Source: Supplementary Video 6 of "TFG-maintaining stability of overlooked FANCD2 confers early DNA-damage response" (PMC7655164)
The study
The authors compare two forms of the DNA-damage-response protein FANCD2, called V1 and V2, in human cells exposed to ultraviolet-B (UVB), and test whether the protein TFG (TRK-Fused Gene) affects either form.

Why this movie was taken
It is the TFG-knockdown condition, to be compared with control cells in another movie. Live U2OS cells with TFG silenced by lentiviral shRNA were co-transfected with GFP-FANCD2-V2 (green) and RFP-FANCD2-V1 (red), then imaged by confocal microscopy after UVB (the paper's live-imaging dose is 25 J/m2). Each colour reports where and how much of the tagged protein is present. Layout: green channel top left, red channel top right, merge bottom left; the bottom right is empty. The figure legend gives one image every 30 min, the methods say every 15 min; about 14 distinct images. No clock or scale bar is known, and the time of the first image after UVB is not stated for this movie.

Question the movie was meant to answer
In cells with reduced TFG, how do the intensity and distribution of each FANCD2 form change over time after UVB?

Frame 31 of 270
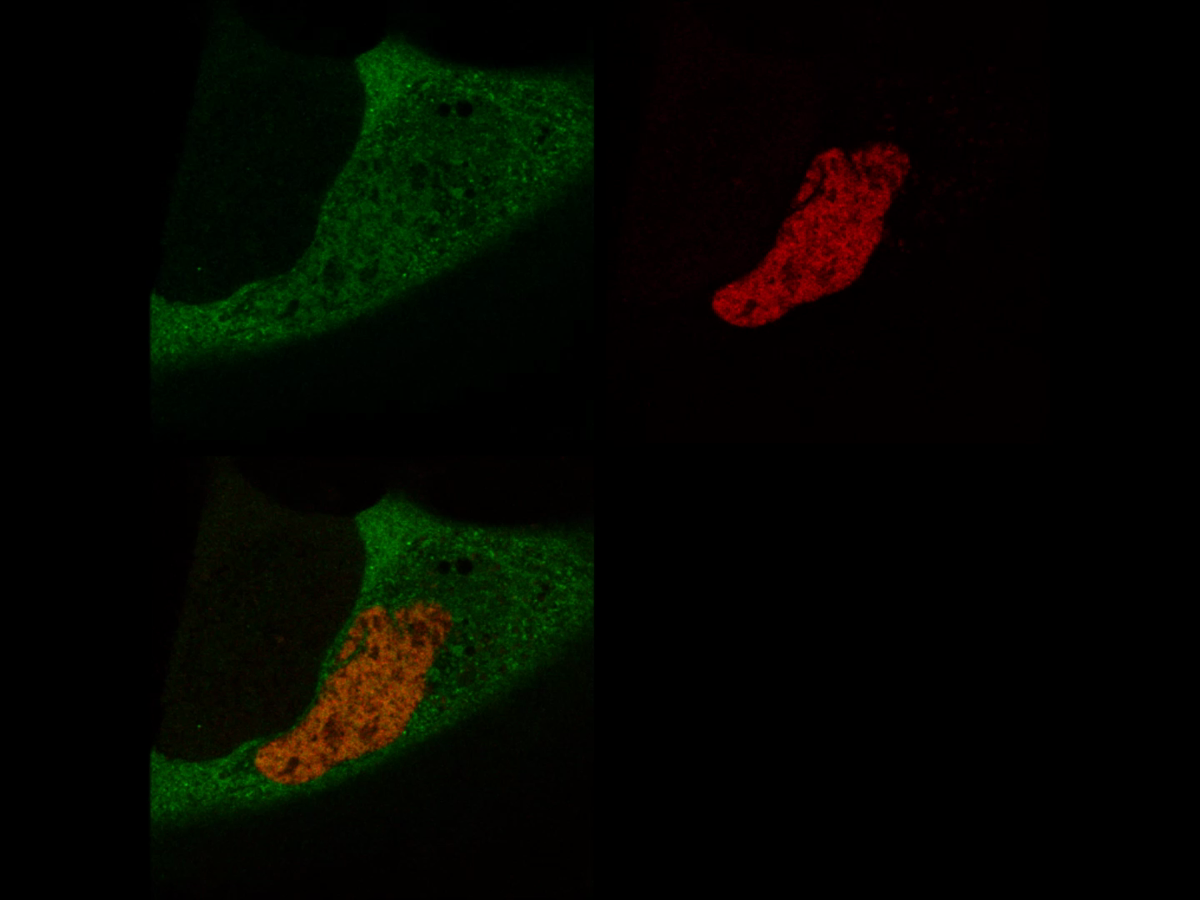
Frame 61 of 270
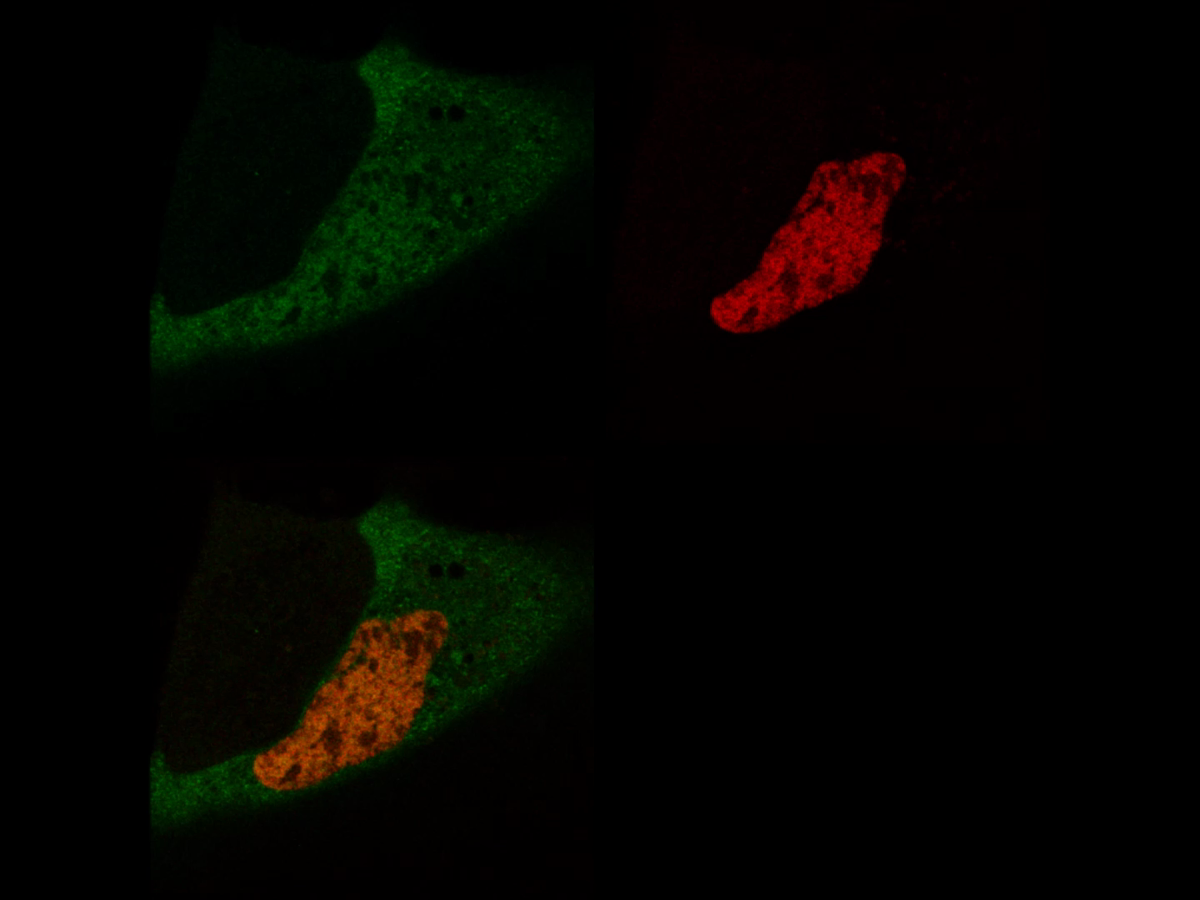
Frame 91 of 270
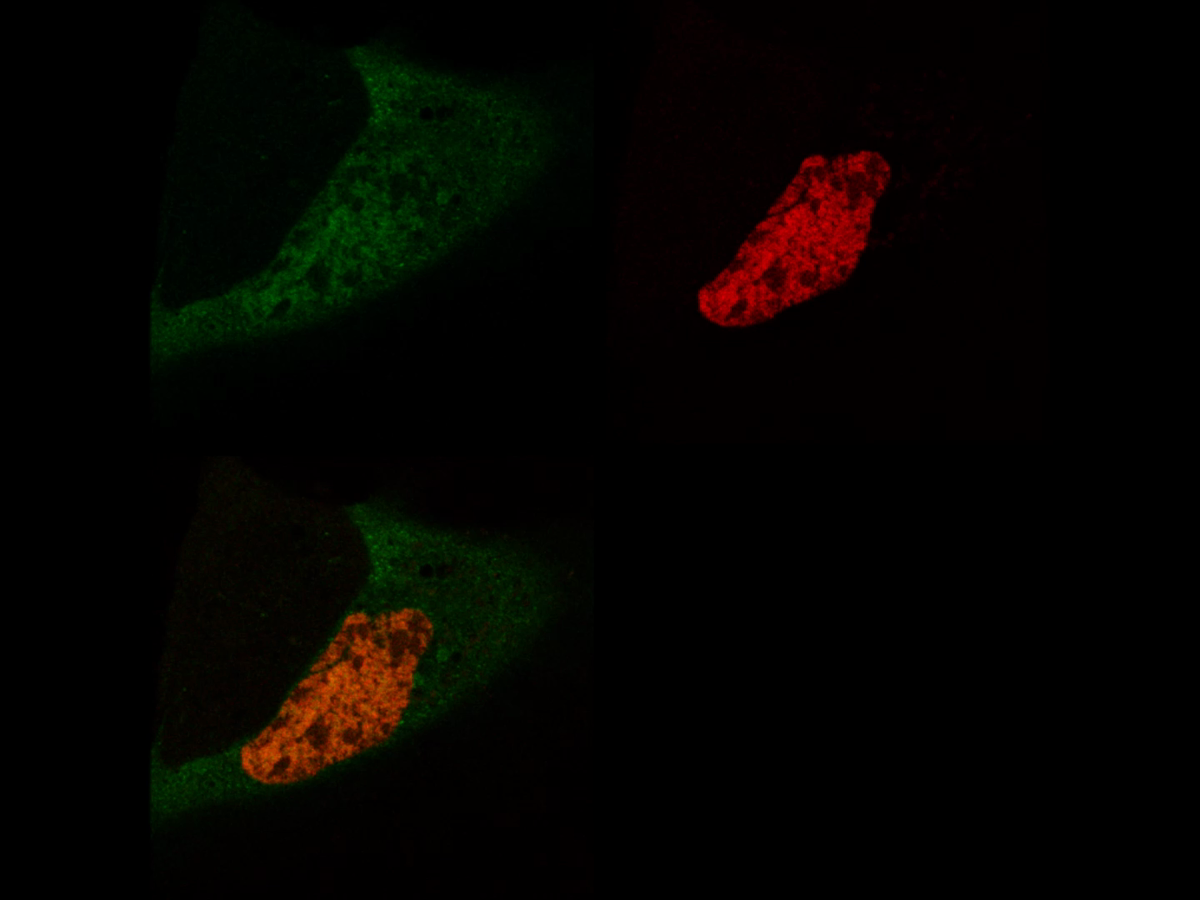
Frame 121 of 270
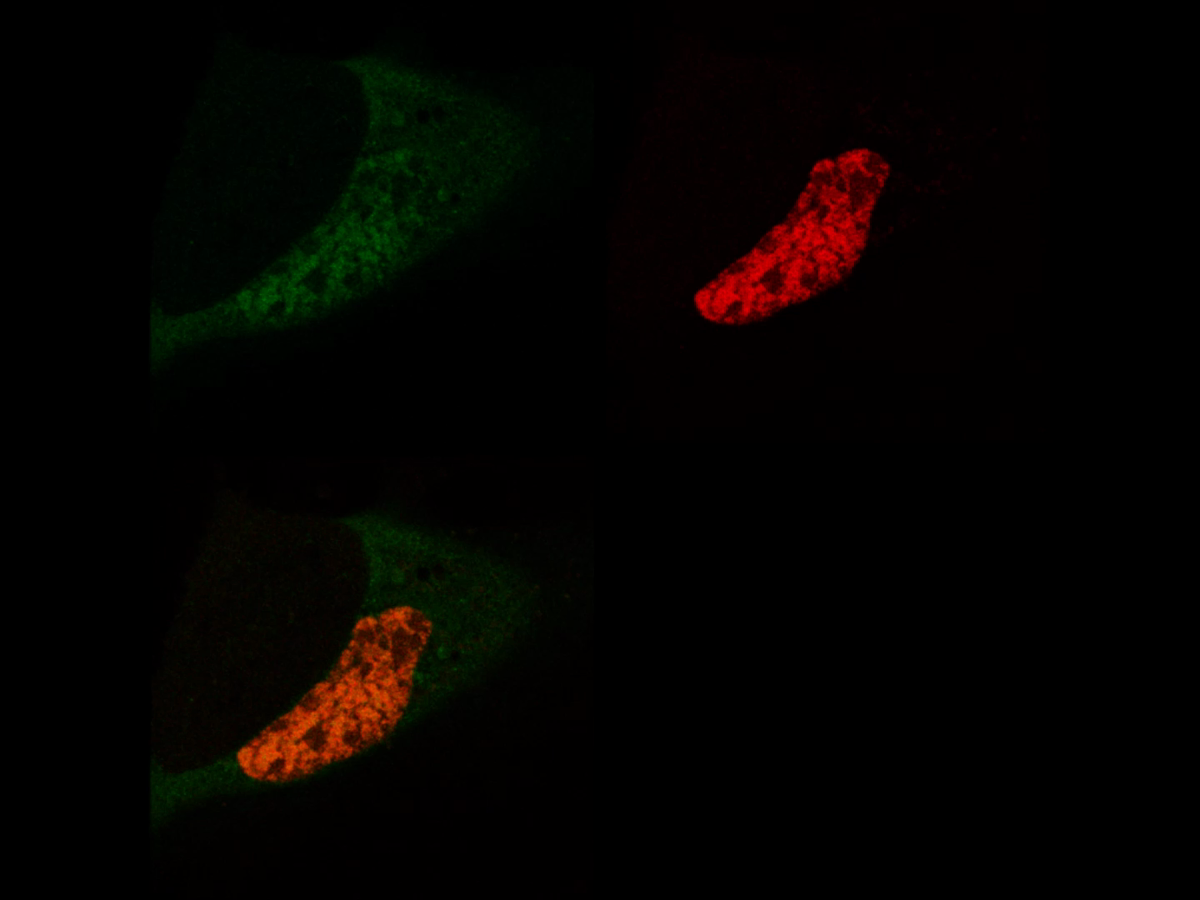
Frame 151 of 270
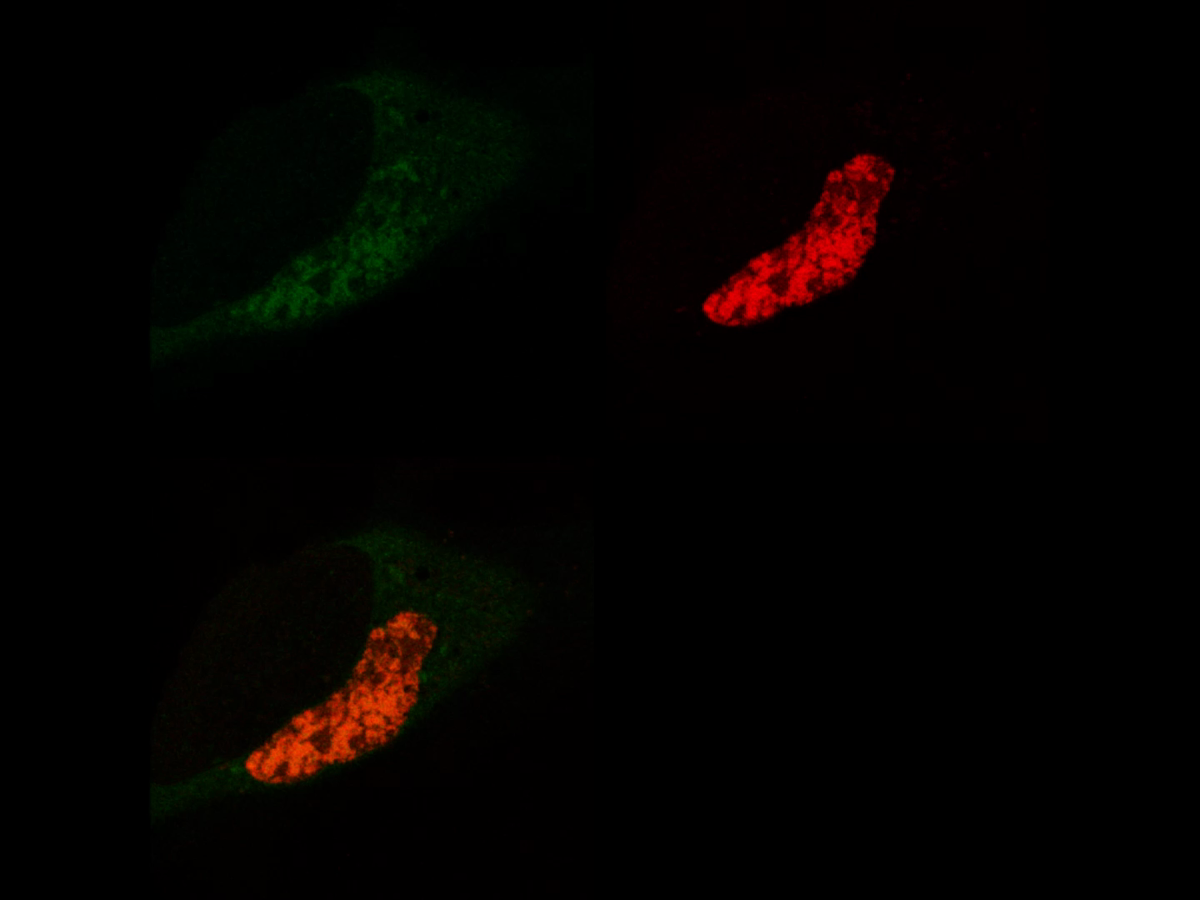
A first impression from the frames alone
Neighbour releases nuclear V1 in one interval, then rounds up several images later without visible division. Seen: a faint elongated nucleus marked by RFP-V1 is clear in the first image and gone by frame 31, leaving a faint even signal through the cell that lasts; the cell takes a domed outline only by frame 151. By the notes, about four fifths of the signal remains, so V1 mostly dispersed rather than being degraded. Known: nuclear envelope breakdown at mitotic entry, or nuclear envelope rupture, releases nucleoplasmic protein. Inference: rounding normally accompanies mitotic entry, so a lag of about four images fits simple mitosis poorly. Loss of the nuclear barrier in a dying cell, or mitosis with late rounding, remain possible. V1 also shows no visible residual chromatin-bound fraction here, unlike in the expressing cell.

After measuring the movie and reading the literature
One cell's nucleus mixes with its cytoplasm
In one faint neighbouring cell of one movie, the red protein spreads out of the nucleus between the first two images after UVB while the green protein, first partly kept out, evens out, and by eye the cell changes shape only about four images later; the cause is untested.

First, what is missing: there is no DNA label, death dye, envelope marker, z-stack or unirradiated movie, so the cause of this event is untested. It was seen in 1 of 1 neighbour cell, in one movie. None of five companion movies repeats it, and only one of them (Video 1, one cell) carries red V1; there V1 stays nuclear.

The movie follows a strongly expressing TFG-silenced U2OS cell after UVB, with a dim cell against its concave side. The file has nine distinct images. In image 1 the neighbour has an elongated, lumpy V1-positive nucleus about six times brighter than its cytoplasm. In image 2 the step is nearly gone and the cell body is about 75% brighter in red; by image 3 inside and outside are equal. Between 78% and 99% of visible red remains in image 2, so most V1 spread and was not destroyed.

The useful addition is in green. V2 was partly excluded from the same outline in image 1, about 7.5 inside against 10.5 outside; the difference shrinks in image 2 and is lost in image 3. Opposite changes in two proteins argue for a lost boundary and against V1-specific export. Weak residual steps in some later measurements do not change this.

The second half of the finding is weaker. By eye the outline becomes domed at frame 151, but area and circularity do not show contraction or rounding beyond mask error, and the cell is cropped.

I favour barrier failure in a damaged, probably dying cell, at about 50%. No V1 nucleus returns, and both cells of Video 5, in the same knockdown, shrink or bleb while TFG appears in a nucleus, although those hand-measured ratios fluctuate. Arrested mitosis (about 25%) cannot be excluded without DNA. A focus change (about 10%) deserves more weight than I first gave: first images in Videos 1 and 3 also look different from the second. Against it, distant cytoplasm brightens, no displaced nucleus is found, and the bright nucleus in the field keeps its area.

The paper does not discuss the event, though Figure 4C prints it, and its statement that V1 is undetectable in cytoplasm does not hold for this cell if the dispersal is real. Damage-linked envelope rupture and pore destruction in apoptosis are known. This is a plausible single-cell case of a known kind, mainly a caution that cells in this movie may be dying.

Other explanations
1. Mitotic entry, or arrested mitosis, about 25%. For: two-way mixing in one interval, no chromatin-bound V1 visible, lumpy nucleus in image 1 could be condensing chromatin. Against: cell stays spread by eye for four images, no chromosome plate or division seen. A plate could be missed at 5-9 grey levels; no positive control for plate detection exists.
2. Isolated rupture in a living cell, about 12%. For: curved nucleus squeezed against another cell. Against: no recovery seen.
3. Nucleus left the optical section, about 10%, raised on rechecking. For: the first interval looks odd in other movies too: in Video 1 the red nucleus is dim and two-lobed in image 1, then a full oval in image 2, and in Video 3 the nuclear outline is poorly defined in image 1 and sharpens later (by eye), which suggests focus or setting changes; red in image 2 declines with distance from the old nucleus. Against: distant cytoplasm brightens and stays flat in image 3; template search is negative; bright nucleus in the same field keeps its area (15.2k, 14.8k px). Without z-stacks it is not excluded.
4. Gain, bleaching, bleed-through or codec, about 3%. Bright-nucleus red 93 to 101 and background 2.3 to 2.9 between images 1 and 2; bright-cell cytoplasm has more green but less red (1.6-1.7). Against my dismissal: that cytoplasmic red later rises to 3.9, unexplained.
5. V1-specific export: disfavoured, since V2 changes the opposite way at the same time.

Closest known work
Nearest opened: PMC13025569 (passages), a review reporting that DNA damage can induce nuclear envelope rupture with ATR involvement and exchange of macromolecules, citing Kovacs et al. (original not opened). Same: damage and nucleus-cytoplasm mixing. Differs: no FANCD2 or UVB live movie in the passages read.
PMC10476967 (passages): states that apoptotic caspases irreversibly demolish nuclear pores; its own case is sublethal trimming that keeps the passive barrier. 
Abstracts only: PMC8823707 (barrier lost early in prophase), PMC4962089 (transient ruptures in lamin A/C-deficient cells), PMC3626589 (caspase-2 leaves the nucleus in apoptosis).
Left as new: only one example with two FANCD2 forms moving in opposite directions. Searches covered open titles and abstracts.

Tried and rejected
Displaced-nucleus template (negative after image 1; works on image 1). Gain, background and bleed-through checks; merge panel as second encoding. Search for a chromosome plate or residual chromatin V1 by smoothing and averaging (none seen, sensitivity unknown). Neighbour masks at frames 190-260 leaked, so late shape numbers were dropped. Area and circularity as tests of rounding did not support it. The red band beside the bright nucleus in image 2 is unresolved (unfinished mixing, thickness or blur). Video 5 boxes are hand-placed.

